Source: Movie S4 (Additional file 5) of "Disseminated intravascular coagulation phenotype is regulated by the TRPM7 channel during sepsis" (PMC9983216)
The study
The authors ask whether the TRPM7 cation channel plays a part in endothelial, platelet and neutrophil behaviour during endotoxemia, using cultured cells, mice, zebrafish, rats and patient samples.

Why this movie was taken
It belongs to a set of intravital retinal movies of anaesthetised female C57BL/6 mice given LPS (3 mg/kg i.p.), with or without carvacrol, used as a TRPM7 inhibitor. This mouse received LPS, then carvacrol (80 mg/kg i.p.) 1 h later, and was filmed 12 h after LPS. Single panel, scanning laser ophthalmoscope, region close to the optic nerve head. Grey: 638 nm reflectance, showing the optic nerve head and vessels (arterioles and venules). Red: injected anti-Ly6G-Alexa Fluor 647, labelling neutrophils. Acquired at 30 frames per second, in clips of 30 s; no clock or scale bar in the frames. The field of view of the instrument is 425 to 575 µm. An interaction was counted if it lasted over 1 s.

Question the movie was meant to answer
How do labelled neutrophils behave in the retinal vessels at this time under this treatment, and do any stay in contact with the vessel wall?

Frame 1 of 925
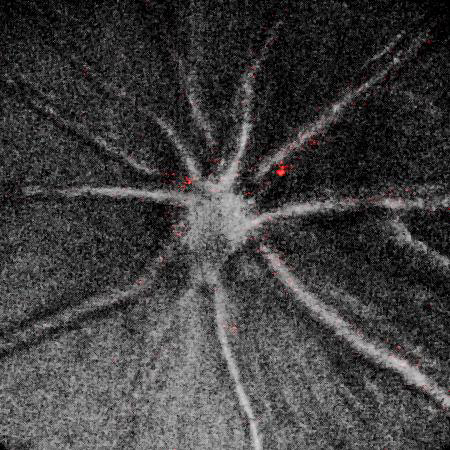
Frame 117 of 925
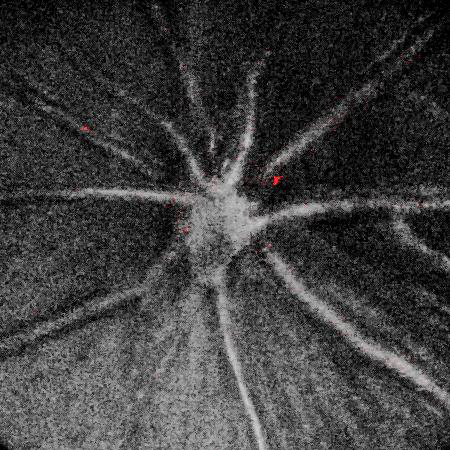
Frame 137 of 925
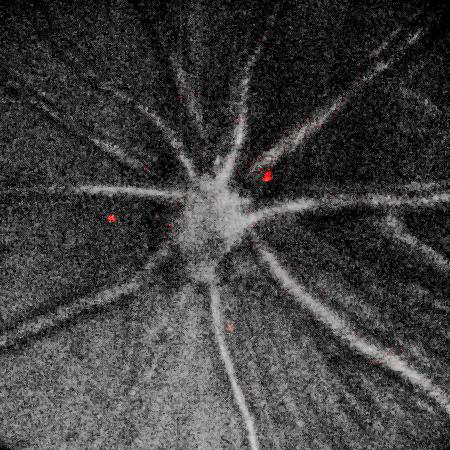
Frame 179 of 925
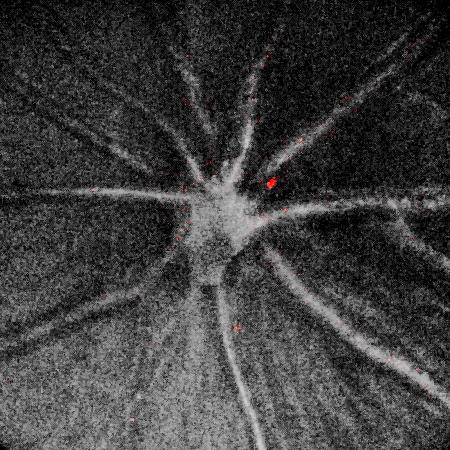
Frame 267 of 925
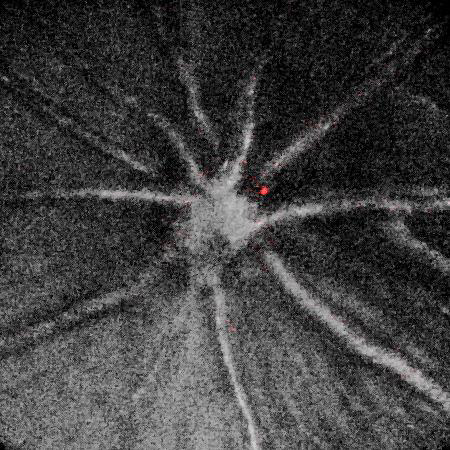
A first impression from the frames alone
Two neutrophils on the same wall roll at independent speeds, both at the same place and at the same time. Frames and notes: the first cell crosses the inner stretch at about 3-4 µm/s, slowing to about 1 µm/s, whereas the second crosses it later at 5-6, then 10-13 µm/s. While both are visible (about frames 370-401), the inner cell is almost stopped and the outer one moves at about 10-14 µm/s. Different speeds at one place argue against a fixed wall property, and different speeds at one time argue against one vessel-wide flow change. Inference: cell-intrinsic adhesiveness (selectin ligands, integrin activation, bound antibody, attached platelets) probably contributes. A local, time-varying shear or two different depths could still combine to give this.

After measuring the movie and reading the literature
Two neutrophils roll at different, changing speeds
Two white blood cells rolling along the same stretch of a mouse retinal vein moved at clearly different speeds, but one of them also changed speed by as much on its own, so this one pair cannot show whether the cell, the vessel wall or the blood flow was responsible.

The cause of the difference is not testable in these files: no flow measurement, adhesion blockade or cell-state label exists, and the test the reader proposed carries no information here. What follows is about one pair of cells in one vessel of one mouse.

A neutrophil rolling on a venule is held by short-lived bonds, so its speed reflects the cell, the wall beneath it and the blood pushing it. The reader saw two labelled neutrophils roll at different speeds along one retinal trunk towards the optic disc and suspected a difference between the cells.

The observation holds. After registration the kymograph shows two clean traces. Over the same stretch the first cell moved at 3.2 px/s and the second, over 20 s later, at 7.8 px/s, roughly 4 and 10 µm/s. The second was faster in 6 of 6 position bins, and the gap survives removal of breath-like jerks. While both were visible, at frames 370-401, they moved at 1.2±0.5 and 8.1±0.6 px/s. Their lanes agreed within about 1-2 px and the spots were alike. So neither a fixed wall speed alone nor a shared flow change alone explains both.

Whether the cells themselves differ stays open. Against it, the second cell by itself varied 2.4 fold over 24 px stretches and briefly fell to 1.7±0.9 px/s. For it, its slowest 24 px stretch (3.5 px/s) was still faster than the first cell's (2.7-2.9), so the ranges do not overlap. A position term plus a time term cannot be tested, because the paths form no closed loop: in 9 of 9 bin choices a cell term added no rank. Vessel streak width was constant, but flow was not measured.

The behaviour is not peculiar to carvacrol. In the LPS 12 h movie without it, 3 of 7 lane-sharing pairs differed at least 2 fold, 6 of 7 at least 1.5 fold, and single tracks varied usually about 2 fold. The two 3 h movies had no sustained bright roller.

The paper pictures these two cells in Fig. 3E and counts rollers in 3F, but I found no individual speeds. Retinal neutrophil rolling after LPS is published, ligand chemistry on leukocytes can change rolling speed, and tether breaks make neutrophils jump.

My reading (inference): ordinary irregular rolling, about 55%, with a lasting cell difference the main rival at about 28%. Observation confirmed, mechanism undecided, interest low.

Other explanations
1. Lasting cell-intrinsic adhesiveness as main cause (~28%). FOR: at the 24 px scale the two cells' speed ranges do not overlap (2.7-2.9 vs 3.5-8.4 px/s); lane, area and signal are alike; leukocyte ligand state can set rolling speed (PMC3102115). AGAINST: in 1 s windows cell 2 falls to 1.7±0.9 px/s, below cell 1's mean; N = one pair, mostly at different places and times; no ligand, integrin or platelet readout.
2. Position effect combined with time-varying shear (~12%). Not excluded: the paths form no closed loop in position x time. In 9 of 9 bin choices adding a cell term leaves the rank of the position+time model unchanged; residual 0.16 px/s with or without it. It needs shear or adhesion 2-4 fold different between early and late frames. Vessel streak width stayed 11-12 px, weak evidence against large calibre change; flow unmeasured.
3. Depth, lane or slope near the disc (~5% for the whole effect; important for the last ~15 px). FOR: below s 18 the lanes part by ~3 px and both spots fade. AGAINST: at s 18-42 lanes agree within ~1-2 px and signal is alike; a common slope would slow both.
4. Drift, timing or tracking artefact (<1%): registered kymographs show two clean traces; the gap survives removal of breath windows.

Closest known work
Nearest opened: PMC7556865, mouse retina after LPS, anti-Ly6G neutrophils rolling and crawling in venules with diverse motility. Same tissue, stimulus and label; differs in adaptive optics, no carvacrol, and no same-place two-cell comparison in the passages read. Left as new: only the numbers for this pair and for 7 pairs in MOESM3.
PMC3102115 (opened): leukocytes lacking PSGL-1 tyrosine sulfation roll faster (88.6 vs 33.1 µm/s); shows a leukocyte-intrinsic cause is possible, by genotype groups.
PMC5663538 (opened): single-cell instantaneous and average rolling velocities on selectins; cell lines in a chamber.
PMC4928115 (opened): tether breaks cause jumps of rolling mouse neutrophils in vitro.
PMC12283074 (opened): retinal AOSLO, no rolling near a laser lesion; contrast only.
PMC7700516 (abstract only): neutrophil rolling velocity in diabetic venules.
That rolling is irregular and varies between cells is established knowledge; I opened no paper making this exact comparison.

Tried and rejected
Image drift and breath jerks (registered; gap remains with breath windows removed); repeated frames (none); wall speed alone and shared flow alone (rejected by the tracks); gross calibre change (streak width constant, weak proxy). Position x time regression: non-identifiable in 9 of 9 bin choices, evidence neither way. My own first statement that one cell varies as much as the pair was weakened: it holds for fold range (2.4) but the 24 px ranges do not overlap. Overtaking in the MOESM3 upper-left vessel is not decisive: cells ~8 px apart across the vessel. MOESM3 lower-right pair: clearly separate at frames 441-471 and 3.1 fold different over shared lane, but they merge near 631-641, so identities afterwards are uncertain. Free-flow velocity could not be measured.

